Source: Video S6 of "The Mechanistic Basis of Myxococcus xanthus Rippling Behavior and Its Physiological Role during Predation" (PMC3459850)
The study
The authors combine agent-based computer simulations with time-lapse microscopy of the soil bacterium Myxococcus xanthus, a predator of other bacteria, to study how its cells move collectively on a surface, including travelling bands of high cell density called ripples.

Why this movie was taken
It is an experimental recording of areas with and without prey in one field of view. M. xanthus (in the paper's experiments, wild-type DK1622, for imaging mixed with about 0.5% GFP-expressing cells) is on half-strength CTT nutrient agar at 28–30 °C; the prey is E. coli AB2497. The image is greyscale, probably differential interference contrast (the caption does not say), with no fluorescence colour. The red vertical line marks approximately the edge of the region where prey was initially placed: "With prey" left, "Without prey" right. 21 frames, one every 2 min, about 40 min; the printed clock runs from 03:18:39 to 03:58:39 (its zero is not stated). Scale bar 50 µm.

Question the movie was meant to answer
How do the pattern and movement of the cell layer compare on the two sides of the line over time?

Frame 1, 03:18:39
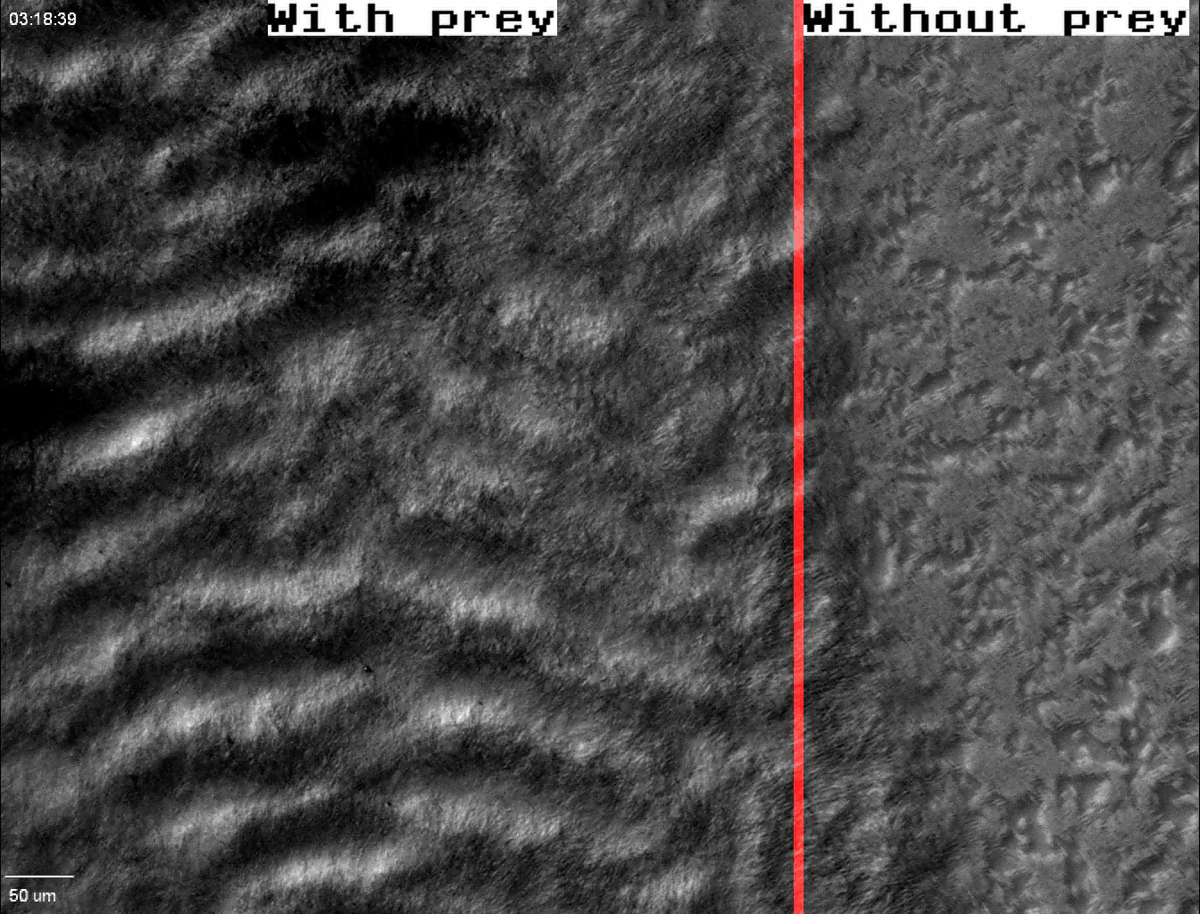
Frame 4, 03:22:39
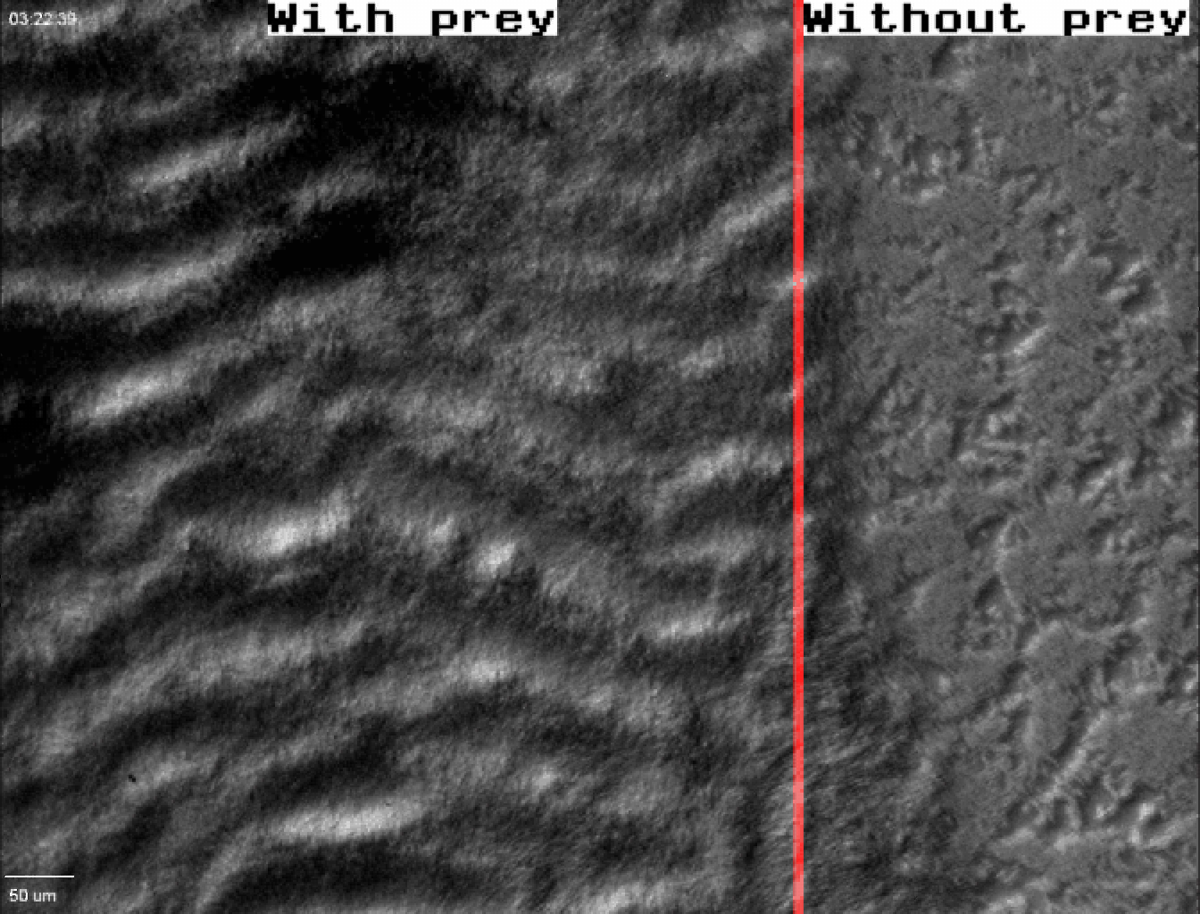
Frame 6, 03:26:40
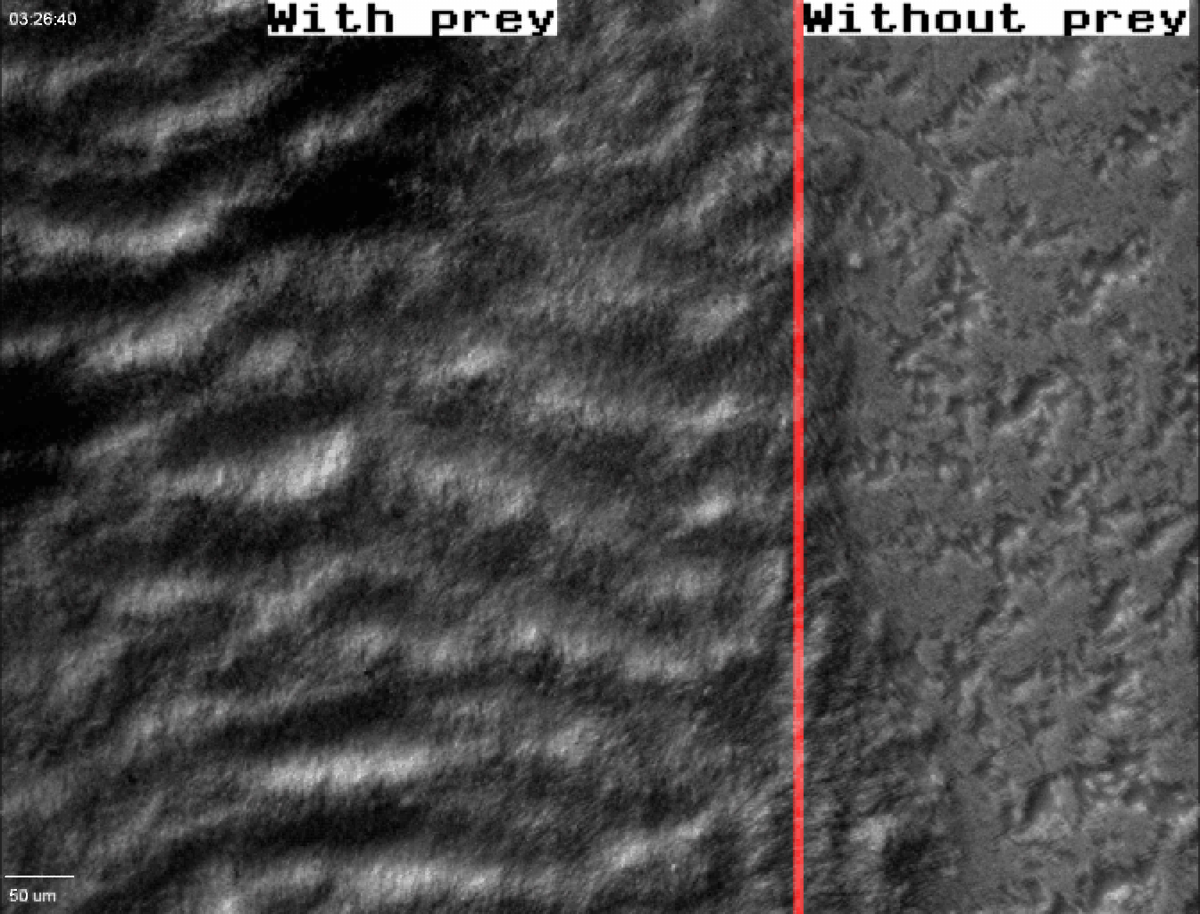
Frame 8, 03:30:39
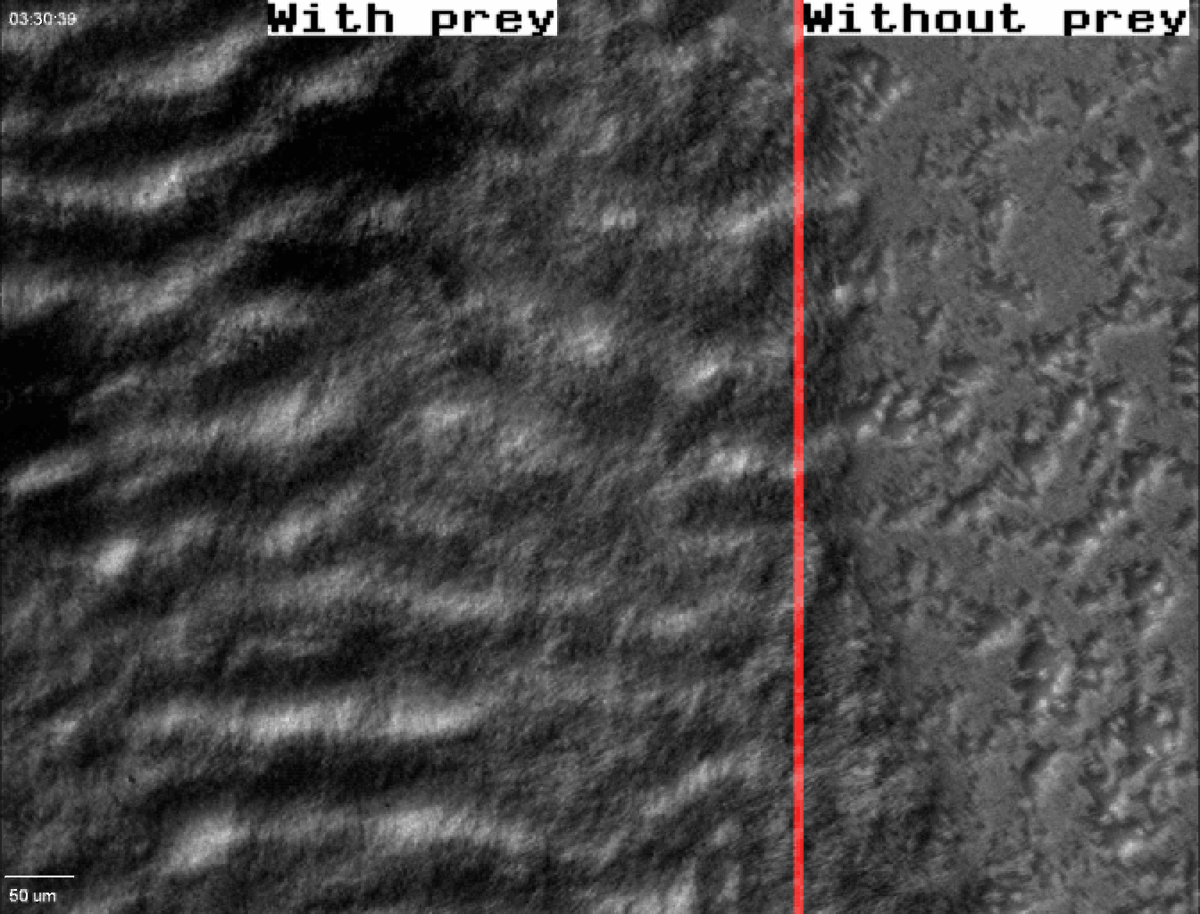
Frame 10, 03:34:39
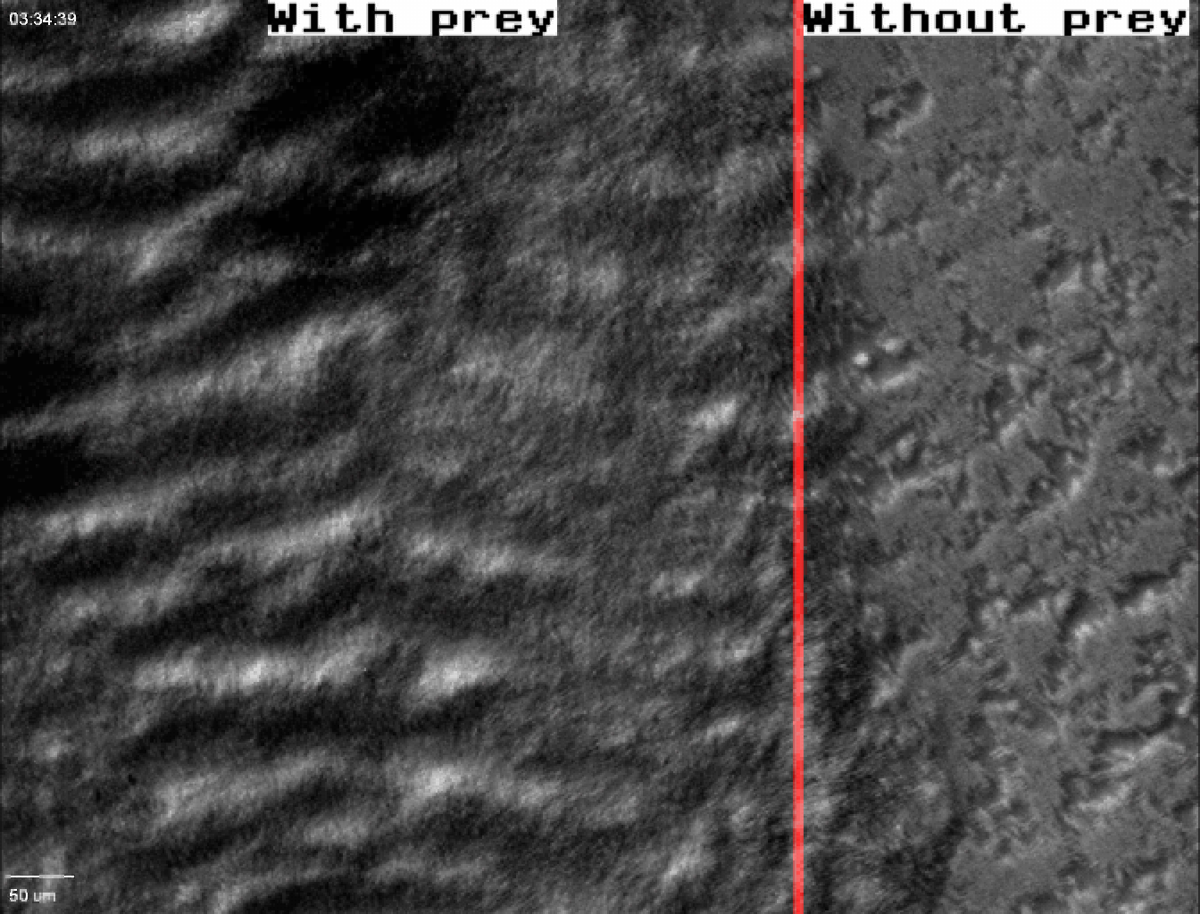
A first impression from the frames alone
A seam where crests end or bend persists through about four wave cycles. Seen: left crests repeatedly stop, or hook toward the upper edge, at nearly the same lateral position (frames 1, 5, 6, 10, 13, 17, 18, 20), and central crests start beyond a darker gap, often offset or at another angle. The chevron or arch shapes (frames 7, 12, 21) have their apex near this place. Crests dissolve and re-form every few minutes, yet the seam stays. The notes describe the angle but not this fixed, gap-like line of crest endings. Inference: it may be a boundary between two domains of cell alignment that exchange few cells, so each side keeps its own wave phase. Such a line would be more stable than the waves and could store the layer's orientation. A groove in the agar or a step in layer thickness is an alternative.

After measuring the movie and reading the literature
Bacterial ripples fade along a fixed narrow lane
In a layer of predatory bacteria rippling over prey, the travelling waves fade along one narrow lane that stays in place for 40 minutes and about four wave cycles; why it is there is not known.

What cannot be tested comes first. This movie has no cell tracks, orientation map or height map, so whether cells cross the lane, and what causes it, stays open.

When Myxococcus xanthus covers prey, its cells gather into crests that travel in opposite directions through one another. The first reader saw left-hand crests repeatedly stop or bend at one place. That is confirmed. Ripple amplitude drops along a lane some 300 µm long, running parallel to wave travel, in 24 of 24 strip-by-time tests, moving at most 24 px (about 18 µm) between thirds of the movie. Drift is negligible. It is the deepest of several lanes, and fades near the bottom of the field.

Separating the two wave directions shows that both fade in the lane. Their shapes differ. Down-going fronts bend there in 59 of 63 band-frames from y 380 downward; up-going fronts bend that way in 1 of 63. Three measurements complicate this: at the top of the lane the down-going bend is not stable; lower down, up-going fronts bend the opposite way; and the down-going bend continues below the lane, where crests are unbroken. So the bend and the gap are only partly the same thing. Both families lose phase order in the lane, with a net step only in the down-going one, and wave defects are as common elsewhere.

Two domains of cell alignment would be expected to bend both families, so that reading is weakened, not excluded. Whether each side keeps its own phase cannot be judged: over four cycles, independent oscillators of equal frequency look just as coherent.

The preferred reading, at about 0.4, is local unevenness of the layer plus weak sideways coupling between cells that move mainly along the waves. The lane map matches the static image over the whole field (r=0.40), yet the nearby dim stripe is offset over most of the lane and continues where crests are barely interrupted. In Video S3 the late static image does not match the lanes, and the relief-free model also keeps its pattern for a while. DIC blindness to one crest direction may deepen the gap, but up-going crests, which are nearly flat, fade too.

The amplitude pattern also persists in Videos S2 and S3 beyond 44 of 44 shifted controls in each; the bend was tested only here. The paper uses this movie to show that ripples need prey, and its analysis averages across the lanes. None of the passages or Figures 1-4 describes lanes. Older ripple papers were out of reach.

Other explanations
1) Wave-borne or lateral-coupling defect without relief, including slow self-organised lanes. About 0.25. For: phase step, defects, persistence in the S1 model, stripe offset. Against: whole-field match to the static image (0.40); the model run is short and lacks a shift control.
2) Cell-alignment domain wall (first reader). About 0.2. For: down-going fronts bend persistently at y 380-840. Against: up-going fronts do not bend at y 380-640 (1 of 42 band-frames), fine texture is similar on both sides, and the bend persists below the lane. Not excluded: texture is weak (magnitude about 0.03-0.25), cells are not resolved, no GFP channel.
3) DIC direction artefact as main cause. About 0.15. Contrast is lowest for crests descending right at about 30-50 deg, so steep down-going segments in the lane would dim, and DIC can also distort front shape. Against: near-flat up-going fronts fade as strongly.
'Each side keeps its own phase': not decidable. Cross-lane coherence is up to 0.98, but independent oscillators of equal frequency give 0.96-0.99; periods are nearly equal (9.4/9.6 and 11.5/11.2 min).
Drift, focus jump, splicing: rejected.

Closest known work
Nearest: PMC3459850 (source, opened): same ripples, aligned cells moving along waves, reversals at crest collisions. New here: persistence of lateral gaps, and different front shapes of the two wave families at one lane.
PMC8468851 (opened, passages): ripples visible in fluorescence can be invisible in phase contrast, a caution that a contrast gap need not be a density gap; measures wavelength, no lanes in passages read.
PMC11754464 (opened, passages): alignment defects in thin M. xanthus layers; no ripple waves in passages read.
PMC8570273 (opened, passages): ripples on prey across mutants; no lanes in passages read.
Older ripple models and Berleman's experiments were not found by the search and not checked, so absence in print is weak evidence.

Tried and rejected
Structure-tensor orientation maps: biased by DIC direction. Column correlation with time-shift controls: 0.52 across the lane at x=400, 0.64 inside the left domain, controls up to 0.45 and 0.58, so ambiguous. Coherence as a coupling test: rejected by the oscillator null. Fine-texture modulation: lower in the lane at y 400 (0.29 vs 0.38-0.42 to the left), but not clearly at y 500 (0.35-0.37 vs 0.37-0.45), so not support. Lane lying exactly on the static stripe: rejected by strip-by-strip comparison. My earlier statement that the bend holds in every third was too wide: it fails at y 260-380.

